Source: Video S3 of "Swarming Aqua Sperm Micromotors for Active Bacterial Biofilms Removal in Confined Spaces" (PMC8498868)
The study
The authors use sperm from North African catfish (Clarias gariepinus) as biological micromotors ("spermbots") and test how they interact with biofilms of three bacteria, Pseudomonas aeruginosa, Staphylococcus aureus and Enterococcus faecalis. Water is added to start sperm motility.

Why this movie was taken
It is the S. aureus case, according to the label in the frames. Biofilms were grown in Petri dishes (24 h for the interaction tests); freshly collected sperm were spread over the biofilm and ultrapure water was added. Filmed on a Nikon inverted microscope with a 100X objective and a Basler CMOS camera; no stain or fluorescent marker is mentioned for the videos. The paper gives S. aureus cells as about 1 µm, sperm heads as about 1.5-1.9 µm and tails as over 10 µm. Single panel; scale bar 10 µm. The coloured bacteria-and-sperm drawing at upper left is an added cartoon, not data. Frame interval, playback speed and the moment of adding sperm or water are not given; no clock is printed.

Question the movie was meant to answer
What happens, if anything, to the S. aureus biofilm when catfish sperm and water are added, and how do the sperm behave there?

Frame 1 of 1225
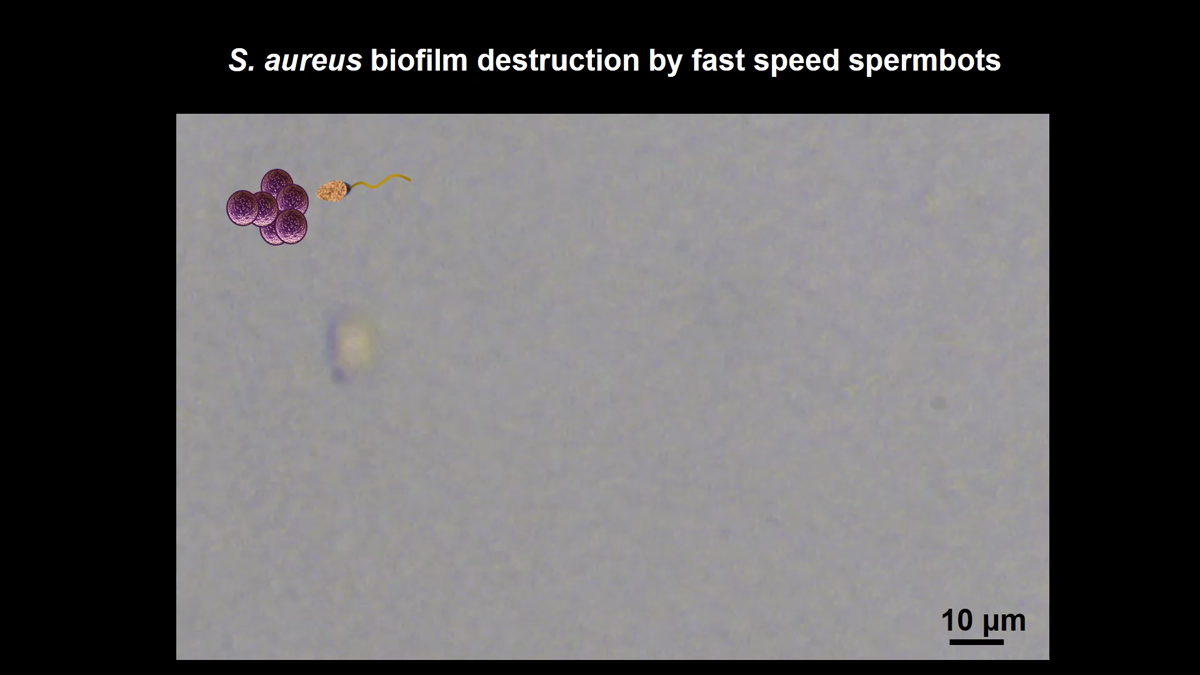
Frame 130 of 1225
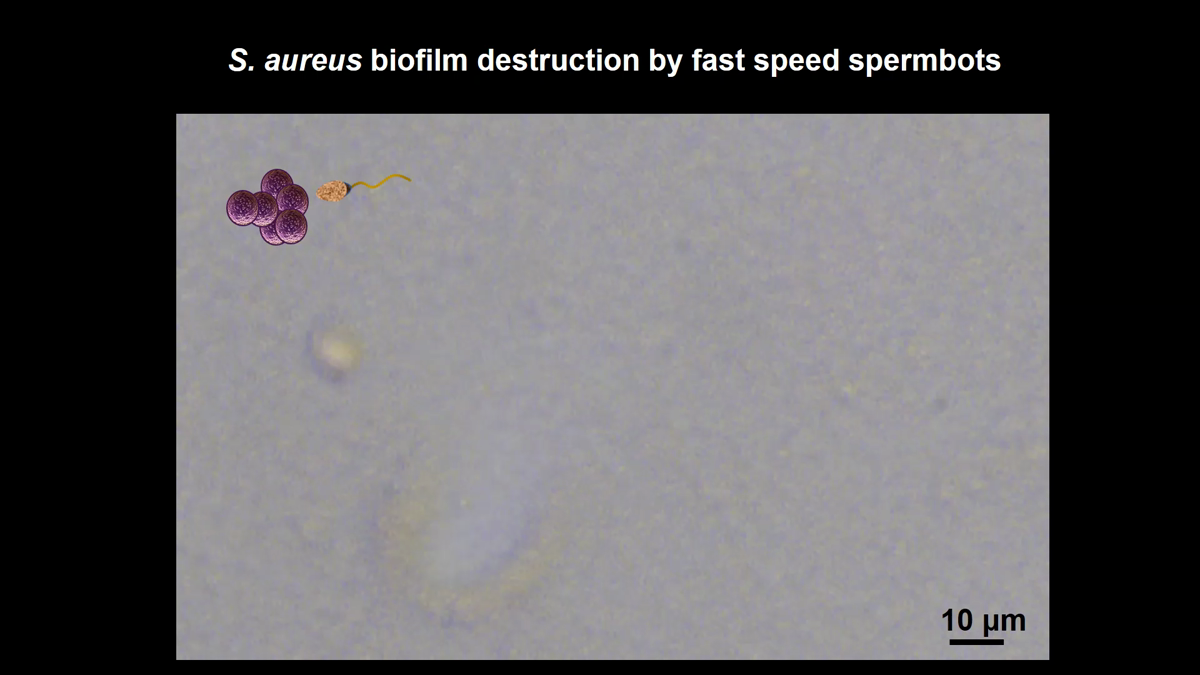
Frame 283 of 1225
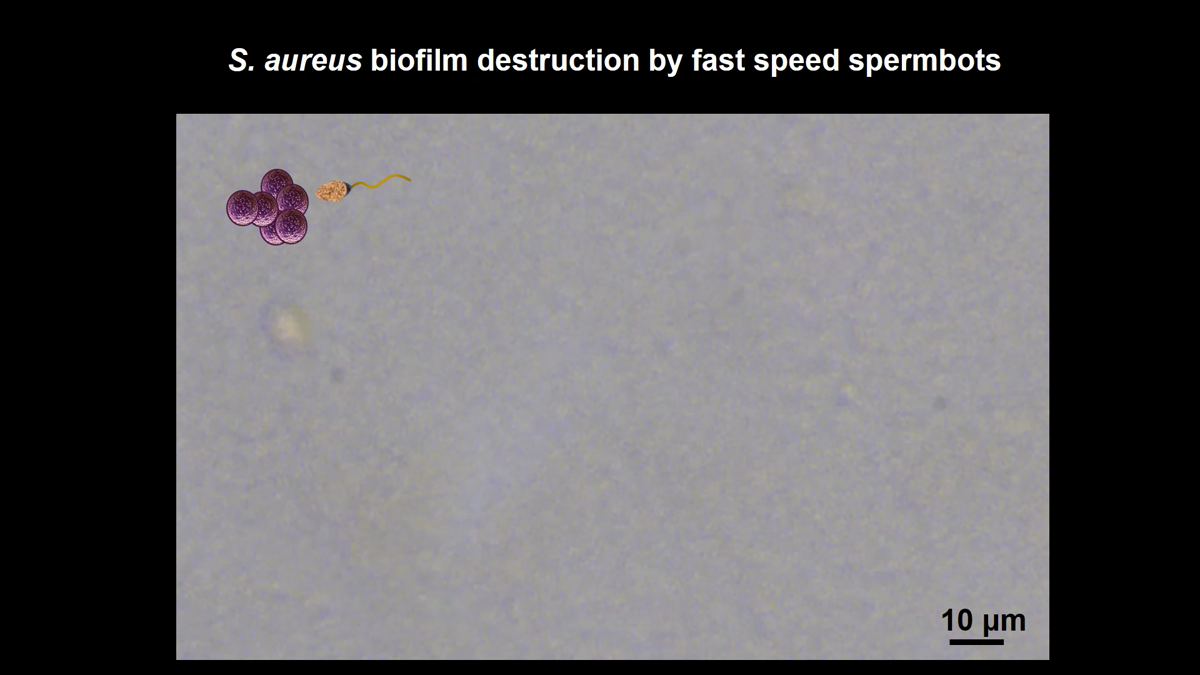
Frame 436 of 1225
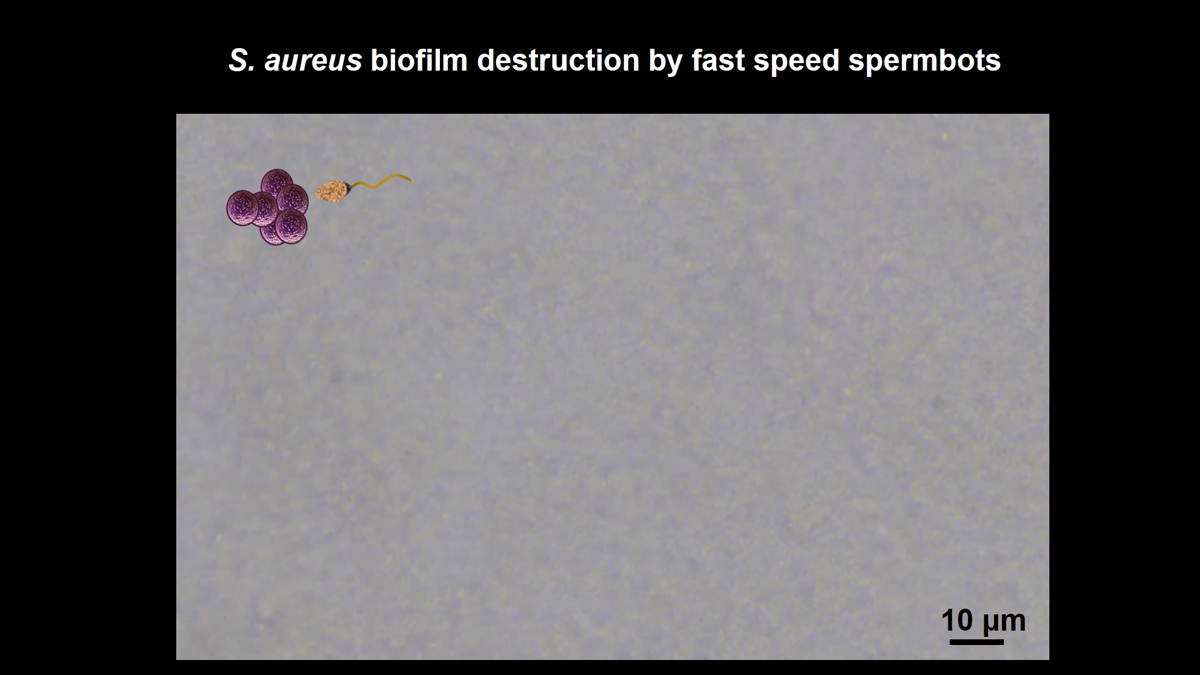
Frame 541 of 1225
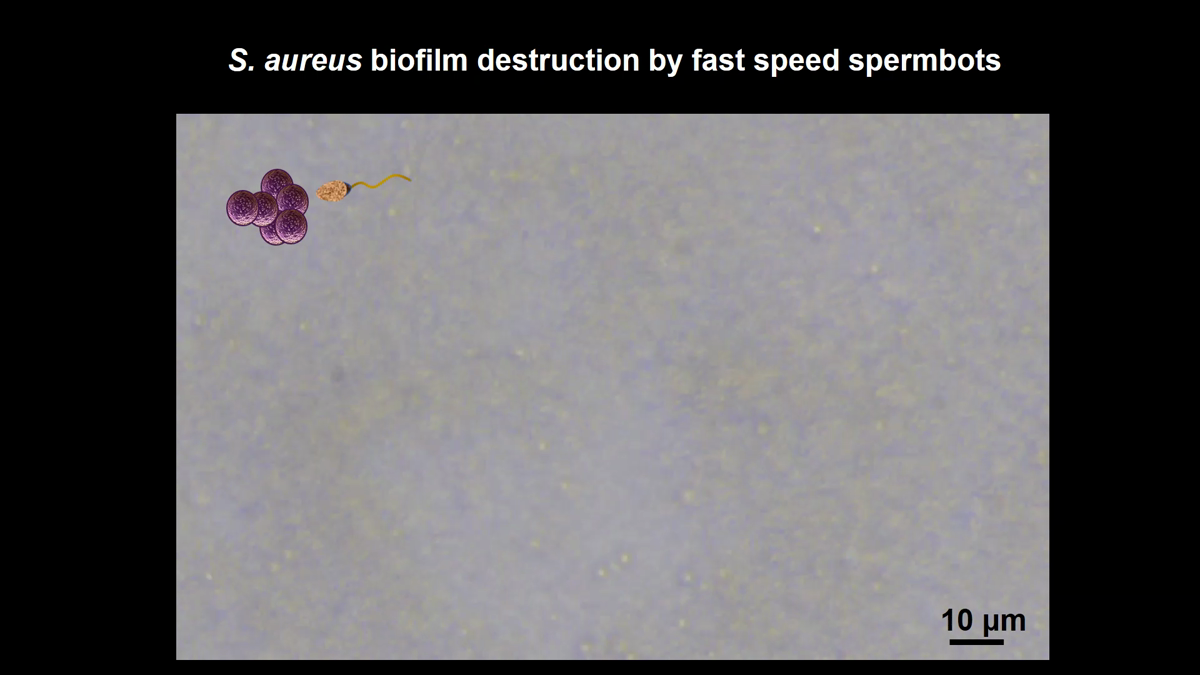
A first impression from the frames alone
A blunt pale tract advances into a layer that otherwise keeps its pattern, banks material at its rim, then partly relaxes. Seen: a smooth tract lengthens and widens to about 45 by 24 µm by frame 130. A diffuse rim lies at the tip and sides. By frames 245-315 the tip draws back and the rim fades, while grain outside keeps much of its pattern. Known: a pushed viscoelastic biofilm can rebound only in part; a starting jet or plume also grows a blunt cap with a rim. Inference: collective sperm pushing or sperm-driven flow could make a gap far wider than one cell. A water jet, a refractive-index plume where semen and water mix, or a defocused body would look similar. This is the clearest local opening seen while the view stays in place.

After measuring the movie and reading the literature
A stalled swimmer seems to open a gap
In one event, a fast-moving disturbance that looks like a swimming sperm stops inside the bacterial layer, and a pale gap then grows backward from it, pushing grain up to about 12 micrometres aside, while four similar swimmers that kept moving left no comparable gap.

Limits first: this is one event, and no movie shows water alone or immotile sperm on a biofilm. The cause is therefore inferred.

The pale finger is real. From about frame 52 it grows down and left to roughly 35-42 µm by frame 127, with a dark rim. The grain itself moves: 4.9 µm outward on average near the tip, up to 12 µm, fading to 0.3 µm at 25-35 µm and zero beyond 50 µm. Drift of the view cannot do this.

The first reader asked whether a group of sperm or a water jet did it. Subtracting successive frames shows something more specific. A point trailed by a fan of churned grain enters at the lower edge, travels about 3 µm per frame up and right, and stops by frame 40. It keeps churning in place. The gap appears about ten frames later and grows backward, towards the tail side. The advance ends near frame 130, when the churn on its axis has fallen to background. This is what a stuck swimmer pumping with its tail should do. Four other streaks that kept moving left no comparable mark: at most +0.92 grey levels against +4.25, with random bands reaching 0.99. That the streak is a sperm, single or bundled, is inferred from its form and speed.

The rebound is weaker ground. In 29 of 34 front windows, about 11 independent patches, grain goes back, by a median of 30%; far windows do not. The rear barely returns (2%), and all displaced windows together return 5%. Other swimmers reach the tract and tip between frames 106 and 172, so they may have moved the grain. The visible retreat of the tip is mostly fading. Elasticity is possible, not shown.

Grain near 1 µm wide, half the width of cells in the sperm-only movie, suggests a bacterial layer. Pale gaps recur later here and in the E. faecalis movie, but in flowing layers.

The paper says sperm enter and break up the films, and shows end-point loss with motile but not immotile sperm; it does not describe this event. Swimming bacilli are known to leave pores in S. aureus film. What is new is one case in which stalling, not passage, goes with the gap. More stalled and passing sperm should be counted, with stained bacteria, depth and a water-only control.

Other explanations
1. Stream of added water (about 15% as driver). For: 500 µL water is added; brown density bands in Video 1; later bulk flow. Against: far field still during the event; the gap begins at a stalled streak and runs opposite to its arrival.

2. Chance overlap: the streak stalls at a weak spot already opening, or stops because of it (about 10%). For: only one stall. Against: no pale change on the axis at frame 40 (+0.24) while churn is already 2.6 times background at frame 37.

3. Refractive plume or defocused body over an intact layer (about 7%). For: unstained, no depth. Against: up to 12 µm of grain motion, about 70% of it remaining at the front at frame 220.

4. Stage drift or codec (under 2%). Against: far-field motion near zero.

5. For the rebound only: pushing by later swimmers or reversed flow rather than elasticity (about 45%). For: streaks converge at frames 106-172. Against: front-only decay with little background motion.

6. Dense semen rather than bacteria is the layer (about 25%, independent of driver). Against: grain size.

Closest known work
PMC9273218 (opened in part): bacilli swim in S. aureus biofilm, leaving pores free of host bacteria; cites Houry 2012 and this sperm paper. Same: swimmers open gaps in S. aureus film. Differs: moving single bacteria leave the pore; here moving streaks leave none comparable and a stalled one does.

PMC8498868 (source, opened): claims disruption by undulating sperm; no deformation measured.

PMC8159377 (abstract only): beating of tethered mouse sperm, energy use. Same: held sperm. Differs: no biofilm.

PMC6946800 (abstract only): gas jets displace and fluidize biofilm. Same: stream displaces film. Differs: turbulent, far larger force.

PMC9544383 (abstract only): model of biofilm deformation and recovery. Differs: no swimmers.

Left as new: one case tying a gap to a stalled swimmer, with the grain displacement measured.

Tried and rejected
Collective pushing by many sperm as the start of the gap: not supported, the opening starts at one streak; others arrive later. My earlier view of fixed agitated strips: replaced, they are moving streaks blurred by averaging. Tip retreat as grain recoil: mostly fading. Equal outward swelling: disfavoured, rear grain moves forward. Camera drift: rejected. Later gap at frames 475-547: matching too poor, mean correlation 0.37-0.67. Rebound in Video 4: masked by bulk flow.

